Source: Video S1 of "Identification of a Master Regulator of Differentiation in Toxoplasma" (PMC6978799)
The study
The authors use Cas9-mediated screening and transcriptional profiling to look for genes involved in the change from fast-growing tachyzoites to cyst-forming bradyzoites, which can be induced in culture by stress such as alkaline medium.

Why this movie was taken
To follow up one candidate gene, BFD1, in living parasites. Left panel ("WT"): the ME49 reporter strain. Right panel ("BFD1 frameshift"): a clone of the same strain with a single-nucleotide insertion in BFD1, giving a premature stop codon. Both express RFP constitutively (magenta, marks all parasites) and carry mNeonGreen under the bradyzoite-specific BAG1 promoter (green, reports BAG1 promoter activity); overlap looks white. The grey background appears to be transmitted light; the host cells are human foreskin fibroblasts. Parasites invaded for 4 h in unstressed conditions, then were shifted to alkaline stress. One image per hour over 72 h; the printed clock runs from 0 to 72 h. Scale bar 20 µm.

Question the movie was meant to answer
During alkaline stress, does the green reporter change in each strain, and if so when and in which parasites?

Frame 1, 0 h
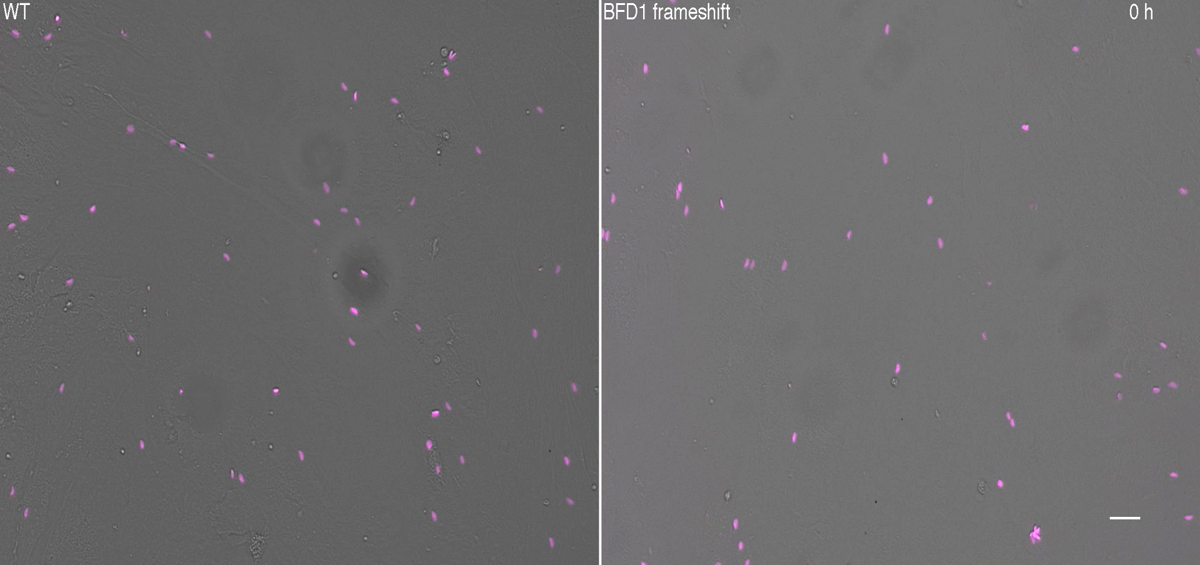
Toxoplasma is an obligate intracellular parasite: a tachyzoite actively enters a host cell, encloses itself in a parasitophorous vacuole and divides by building two daughters inside the mother, so each vacuole becomes a clone. Under stress such as alkaline medium, some tachyzoites slow down and become bradyzoites, remodelling their surface and metabolism and turning the vacuole into a walled cyst. BAG1, a small heat-shock protein of the bradyzoite cytoplasm, is a standard marker of that switch, so mNeonGreen here reports that its promoter has been turned on. The frameshift should truncate BFD1, which encodes a Myb-like DNA-binding protein. Comparing the strains therefore asks whether parasites need BFD1 to turn stress into a bradyzoite programme, or can switch without it.

Both populations now start as recently added, undifferentiated parasites. RFP marks scattered, mostly single ovals about 4–7 µm long, the size of individual tachyzoites, as expected 4 h after invasion and before much division; one star-shaped cluster in the mutant could be several parasites that entered together, or a clump that has not invaded. I see no convincing BAG1 reporter in either strain. The pale edges on some wild-type parasites are probably refraction in transmitted light overlapping RFP. The fibroblasts are thin and barely outlined, so intracellular position is inferred from the protocol.

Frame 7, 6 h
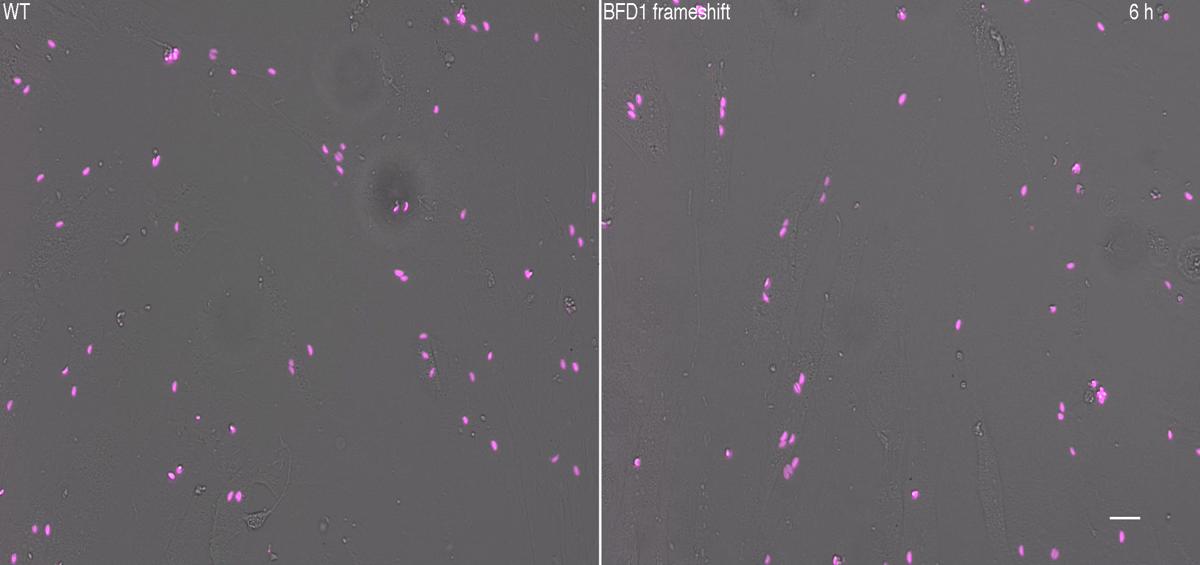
Both strains seem to be starting tachyzoite-style replication, and neither has visibly turned on BAG1. The clearest case is in the wild type beside the dark out-of-focus spot: one of two faint ovals at 4 h is a round body by 5 h and carries an internal seam by 6 h, as expected of a mother being consumed by two internal daughters. Most others are still single, as expected of an unsynchronised population.

Several close pairs are encounters, not divisions. Under the dark spot, a second wild-type parasite is already well separated from the first when it appears at 4 h. In the mutant, a body arrives beside a single oval at 3 h, lies alongside it at 4 h and is apart again by 6 h. These parasites have bright refractile edges and turn or shift within an hour, so they are probably tachyzoites still outside cells, gliding or drifting.

A bright wild-type clump that appears at 2 h came too suddenly to be division, so probably drifted in. Other parasites shift together along the fibroblasts' long axes, likely carried by their hosts.

Having no reporter at 6 h is not yet a difference between strains. In other work, BFD1 protein and strong BAG1 induction are seen after about a day of alkaline stress (PMC11697163), so these early divisions probably precede commitment.

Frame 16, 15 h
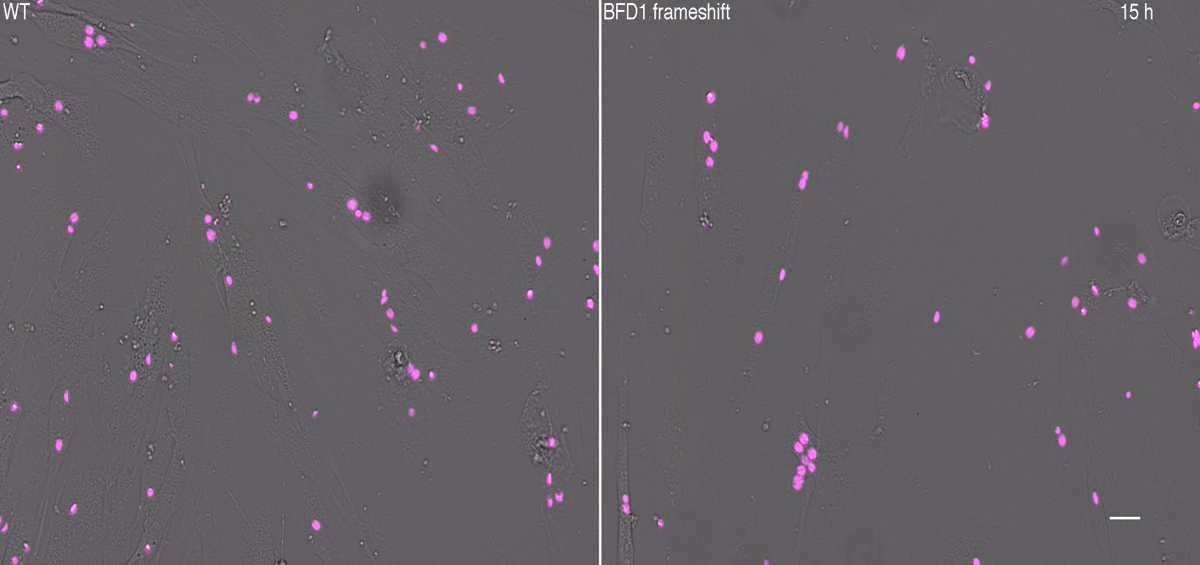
Both strains are still growing slowly as RFP-marked parasites, with no BAG1 reporter detectable in either by 15 h. Many bodies have become plumper and rounder in both strains, the mutant's at least as large as the wild type's, which fits parasites enlarging before division or daughters lying too close to resolve. Most remain singles or small groups, well short of unstressed tachyzoite growth in other work, so alkaline stress is probably already slowing the cell cycle.

The mutant's large cluster is not a burst of division: a pair and two trios along one fibroblast, already about eight bodies at 7 h, draw together steadily between 9 and 14 h, their combined length falling from about 77 to 35 µm. Their vacuoles were probably carried by host cytoskeleton or host-cell contraction.

The wild-type clump that drifted in earlier breaks into refractile granules and loses most of its RFP by 15 h, suggesting dying, perhaps never-internalised parasites. Several fibroblasts also look more granular and sharply outlined, possibly from pH stress. The strains still cannot be told apart by differentiation.

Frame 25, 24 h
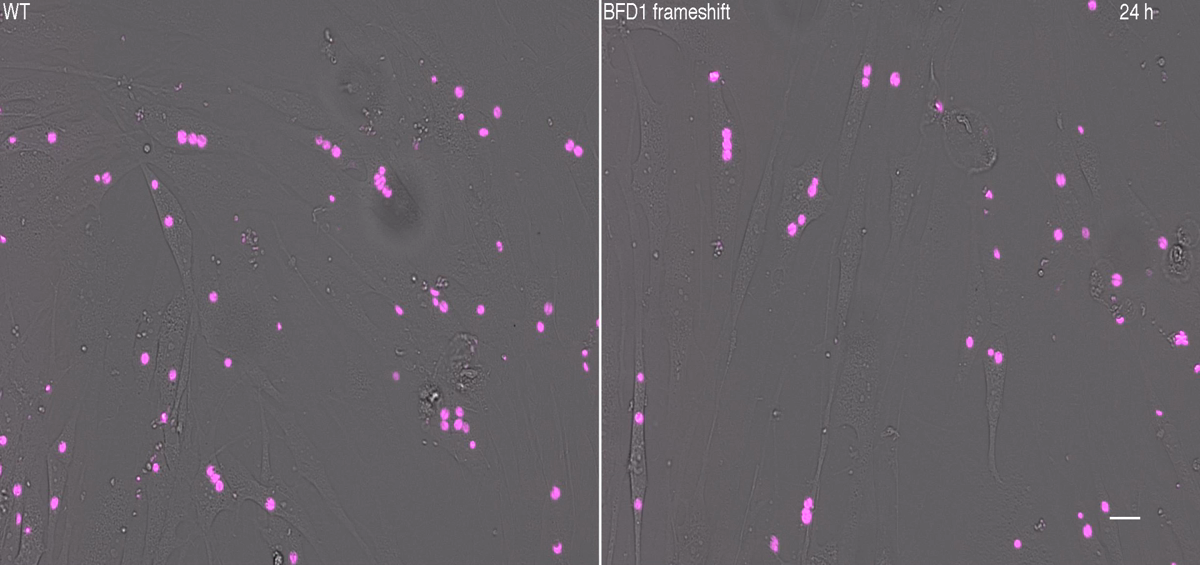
Both strains are still enlarging and dividing slowly, and at 24 h neither shows convincing BAG1 reporter, so any commitment to the bradyzoite programme has not yet reached detectable BAG1 output. In the wild type, the largest RFP-marked body in one small group becomes lobed from about 18 h and shows at least two or three tightly joined lobes from 21 to 24 h. It remains one cohesive mass, so it is probably a single vacuole holding several parasites rather than two bodies newly separated. Many bodies in both strains are now broader and some are seamed, probably also vacuoles with two or more tightly packed parasites. The mutant therefore survives and grows in alkaline medium, with no obvious growth defect so far.

Host movement explains most of the regrouping. The mutant's cluster of eight splits by 18 h into two files, one later leaving the field, which supports separate vacuoles carried by fibroblasts. A touching mutant pair also separates along one spindle-shaped host, so close pairs are not reliable evidence of division. The wild-type group beside the refractile debris assembles within about two hours, too fast for replication.

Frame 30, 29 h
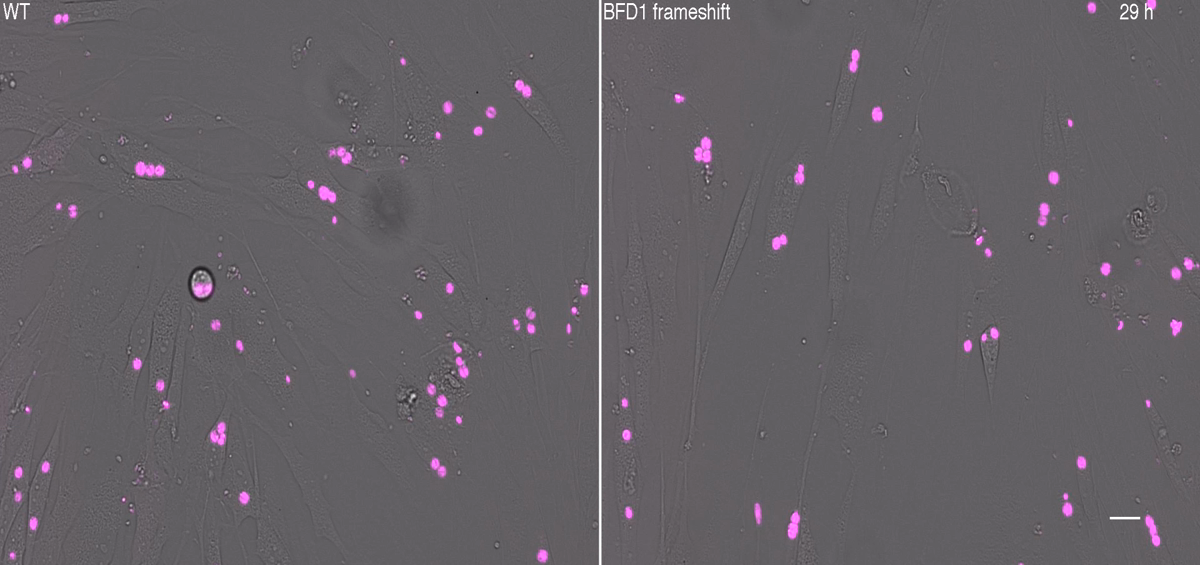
Neither strain has detectable BAG1 reporter yet, so 29 h of alkaline stress still does not separate them. The clearest event is in a host cell: an infected wild-type fibroblast, spread as a spindle until 25 h, retracts by 26 h and is a refractile ball by 27 h. Its two RFP-marked parasites are swept in with it, good evidence that they are intracellular. Such rapid rounding means lost adhesion and a contracting actin-myosin cortex. It could be mitosis, but the cell has not divided or respread by 29 h, so stress-related detachment or early death is plausible. The parasites keep their RFP; paleness over them is probably refraction, not BAG1.

Slow parasite growth probably continues: one wild-type body looks two-lobed at 28 h and seamed at 29 h. In the mutant, a file of three becomes a compact group of about four, through either division or rotation of hidden bodies. Another mutant pair forms by convergence, which again looks like host-driven transport.

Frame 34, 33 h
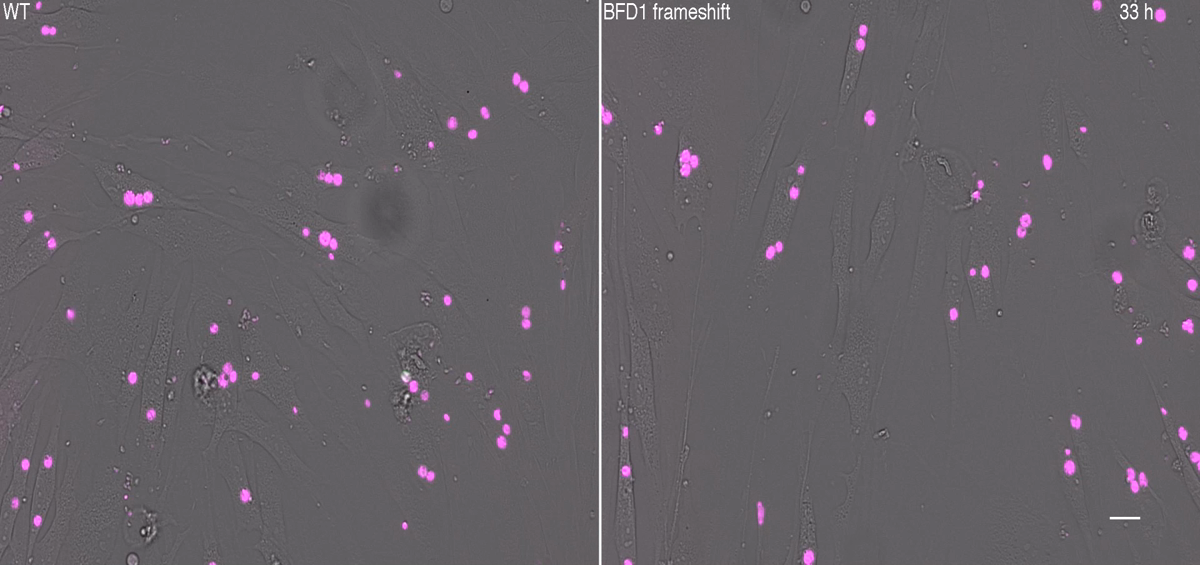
The first plausible BAG1 activation is appearing in the wild type. One RFP-marked body beside the refractile debris grows paler from about 31 h and is nearly white by 33 h, as expected if mNeonGreen is accumulating over RFP. The steady rise over successive hours favours promoter activity over a flicker of refraction, but the debris scatters light, so persistence is needed. Other wild-type parasites and all visible mutants remain RFP-only. Such patchy onset would fit parasites committing individually; one candidate cannot yet separate the strains.

The rounded host was probably dying rather than dividing: a similar ball appears about 80 µm away at 30 h, beside an existing parasite group, and collapses into granular debris by 31 h. If it is the same detached cell, its two parasites' RFP faded or became untraceable; the neighbouring group stays at about four. A second ball nearby also collapses by 32–33 h, suggesting continuing stress-related host loss.

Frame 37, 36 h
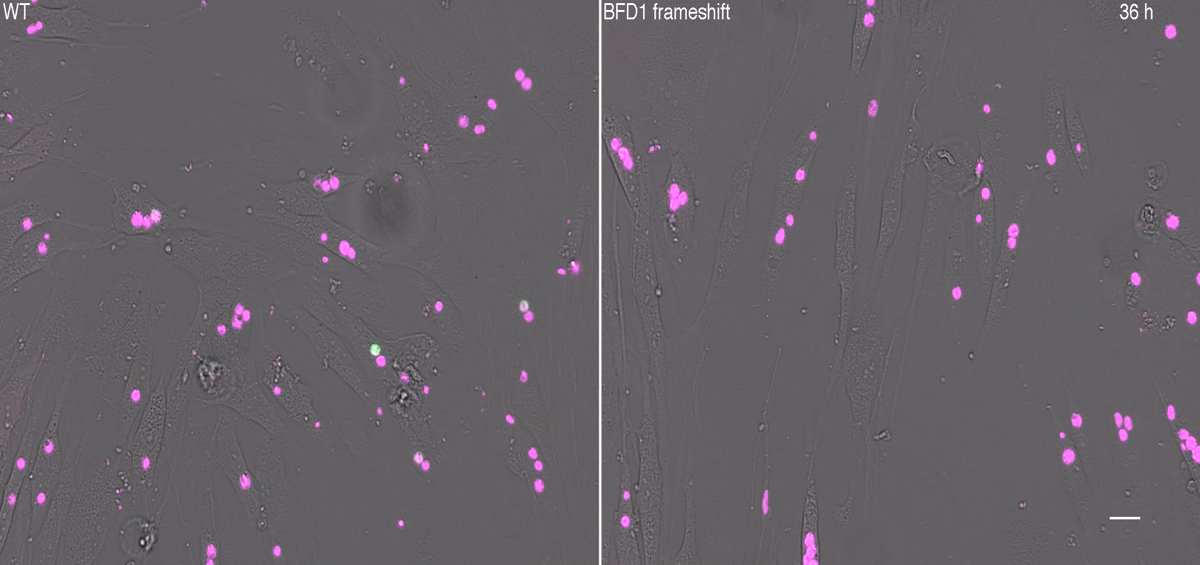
Wild-type parasites are now switching on the BAG1 promoter, vacuole by vacuole. The candidate beside the debris was real: its mNeonGreen keeps rising until it outshines RFP, and it stays bright as it moves clear of the light-scattering granules. Between about 34 and 36 h, reporter also appears in three other places: one member of each of two pairs and the end body of a row of three. Their immediate neighbours remain RFP-only. Neighbours so close share the medium, and probably often the host cell, so stress alone does not set the timing. Each body is probably a separate vacuole whose parasites commit according to their own state, perhaps cell-cycle position. Commitment must precede detectable protein, so it began before 33 h.

No visible mutant parasite has reporter, although lobed, seamed bodies suggest continued division within vacuoles. This is the first hint that BFD1 acts upstream of BAG1, but with only about four wild-type positives, the mutant could still merely be late.

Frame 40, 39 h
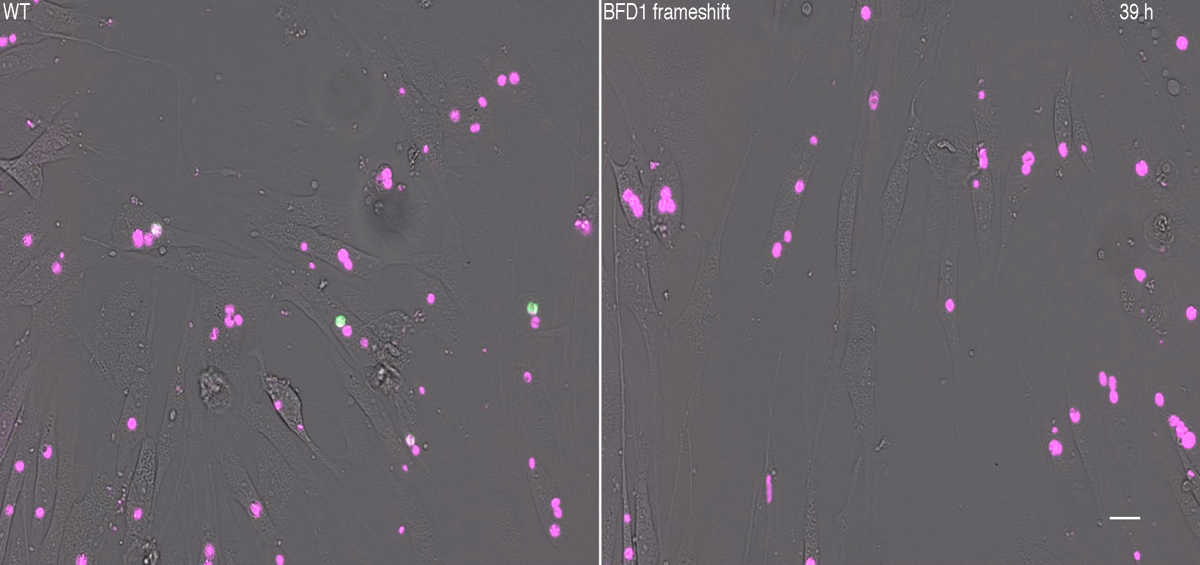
The wild-type parasites that switched are deepening their commitment rather than being joined by others. The same four bodies carry BAG1 reporter at 39 h, and I see no convincing new one. In one vertical pair, the upper body goes from pale to reporter-dominated between 37 and 39 h, so mNeonGreen is still being made there. Persistence alone would say less, because mNeonGreen is a stable protein.

The brightest body travels about 30 µm together with its RFP-only neighbour. This suggests that one moving fibroblast carries both, and supports separate vacuoles responding differently within a shared host. Another wild-type host contracts into a sharply outlined, granular spindle by 37 h and stays that way; the parasites over it remain reporter-negative, so visible host stress does not obviously predict switching.

Mutant parasites still show no reporter. One rosette-like body briefly resolves into lobes at 38 h, and another has a central seam, consistent with several parasites per vacuole. They have therefore probably divided without activating BAG1, though lateness remains possible.

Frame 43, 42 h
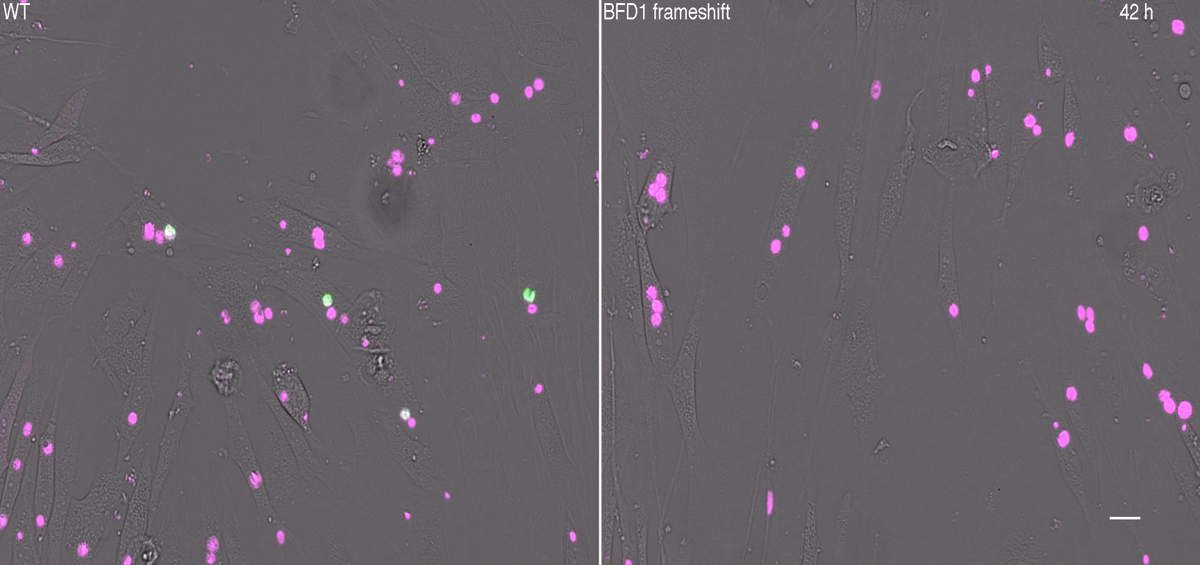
The wild-type programme is still deepening within the same four vacuoles rather than spreading. The most recent weak one, in the lower pair, goes from pinkish to nearly white by 42 h, so its BAG1 promoter is probably still active. Their immediate neighbours remain RFP-only, and I see no convincing fifth positive. The brightest vertical-pair body, already divided by a seam at 39 h, opens along it into two reporter-bearing lobes by 42 h. This could be two or more parasites sharing one vacuole, and so a lineage-wide switch that followed division rather than a new division.

Mutant vacuoles remain reporter-negative although several are as large as, or larger than, the positive wild-type bodies, making poor growth a less likely explanation. One opens into four lobes at 40 h and closes up again by 41 h, good evidence for about four parasites in a single vacuole without BAG1. One file moves about 70 µm in three hours, keeping together while a neighbouring clump stays nearly in place, as expected if a migrating fibroblast carries it. The strain difference now spans about nine hours, strengthening the case for needing BFD1, but positives remain few.

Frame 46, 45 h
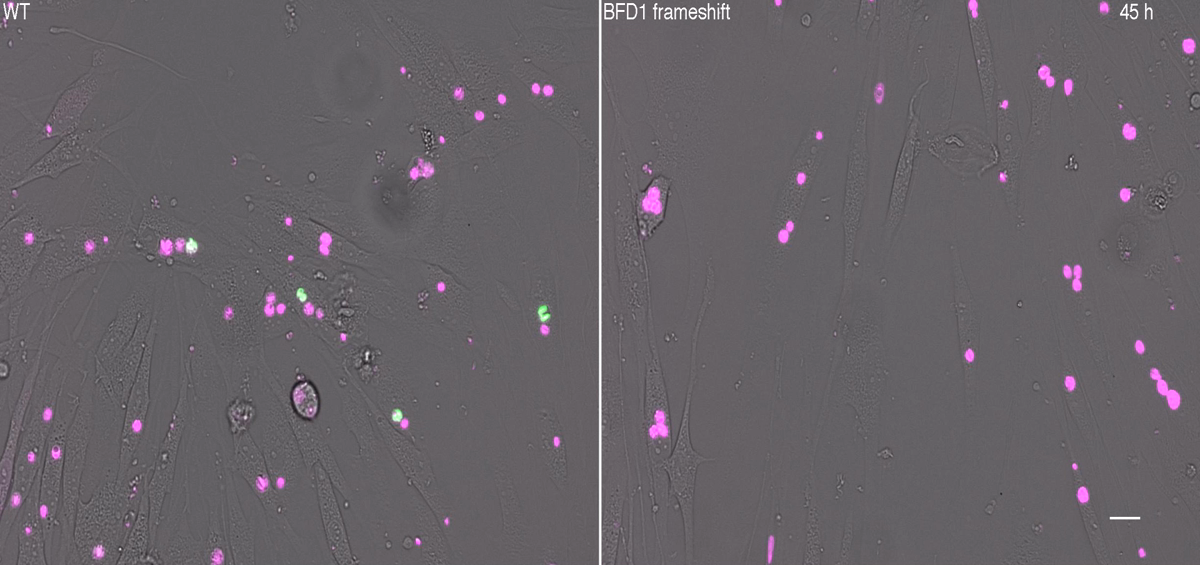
The committed wild-type vacuoles hold their BAG1 programme without recruiting others: the same four carry reporter at 45 h and their neighbours remain RFP-only. The two weaker ones shift from nearly white toward mNeonGreen, so the promoter is probably still active there. In the brightest, the notch persists as the vacuole turns, showing two elongated lobes joined at one end. Sister parasites commonly stay linked at their basal ends after division, so this is probably a pair that both express BAG1. Its seamed, reporter-negative neighbour probably also holds two, so having divided is not sufficient for switching.

The granular wild-type host stretches into a thin spindle by 44 h, then rounds within an hour with faint RFP inside, probably detaching or dying.

No mutant vacuole shows reporter. One mutant trio travels about 80 µm with its fibroblast, whose body moves away and draws out a long, thin process behind it, direct support for host-driven transport. The strain difference now spans twelve hours.

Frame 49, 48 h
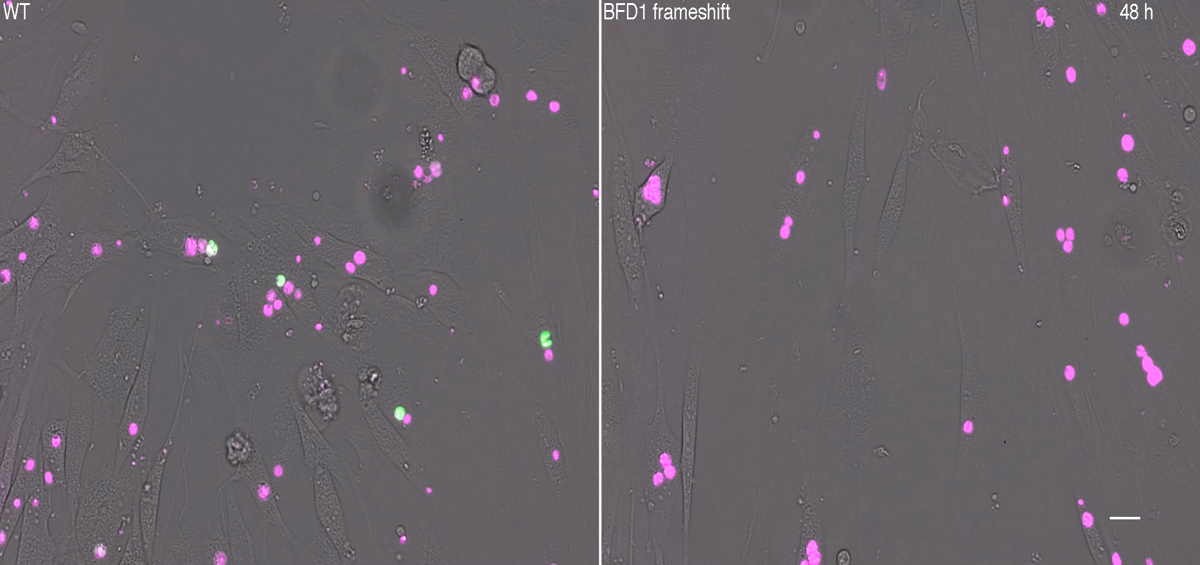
The wild-type bradyzoite programme continues in the vacuoles that had already switched. The same four clearly carry BAG1 reporter, and the one in the lower pair becomes strongly mNeonGreen-dominated, so its promoter is probably still active. The vertical-pair positive shows a third lobe at 46 h, so that vacuole probably holds more than two parasites, all expressing BAG1. A rosette-like body near the lower edge turns from RFP-only toward pinkish white between 45 and 48 h and is probably a weak fifth positive, but this needs to persist. A tiny reporter-like spot at 47 h is gone an hour later, so I do not count it.

Host and parasite fates now diverge. The infected wild-type host that rounded by 45 h loses its smooth outline and is granular debris by 48 h, confirming death. A small reporter-negative vacuole near the central cluster loses nearly all its RFP between 45 and 47 h, probably dying. Another host rounds at 47 h, drawing nearby parasites together, and becomes two-lobed at 48 h. This could be cytokinesis, though blebbing before death remains possible.

Mutant vacuoles stay reporter-negative, including one carried about 50 µm by its elongating fibroblast. The largest body in one file looks newly lobed, consistent with growth without BAG1 activation. The mutant now lags the first wild-type positive by about fifteen hours.

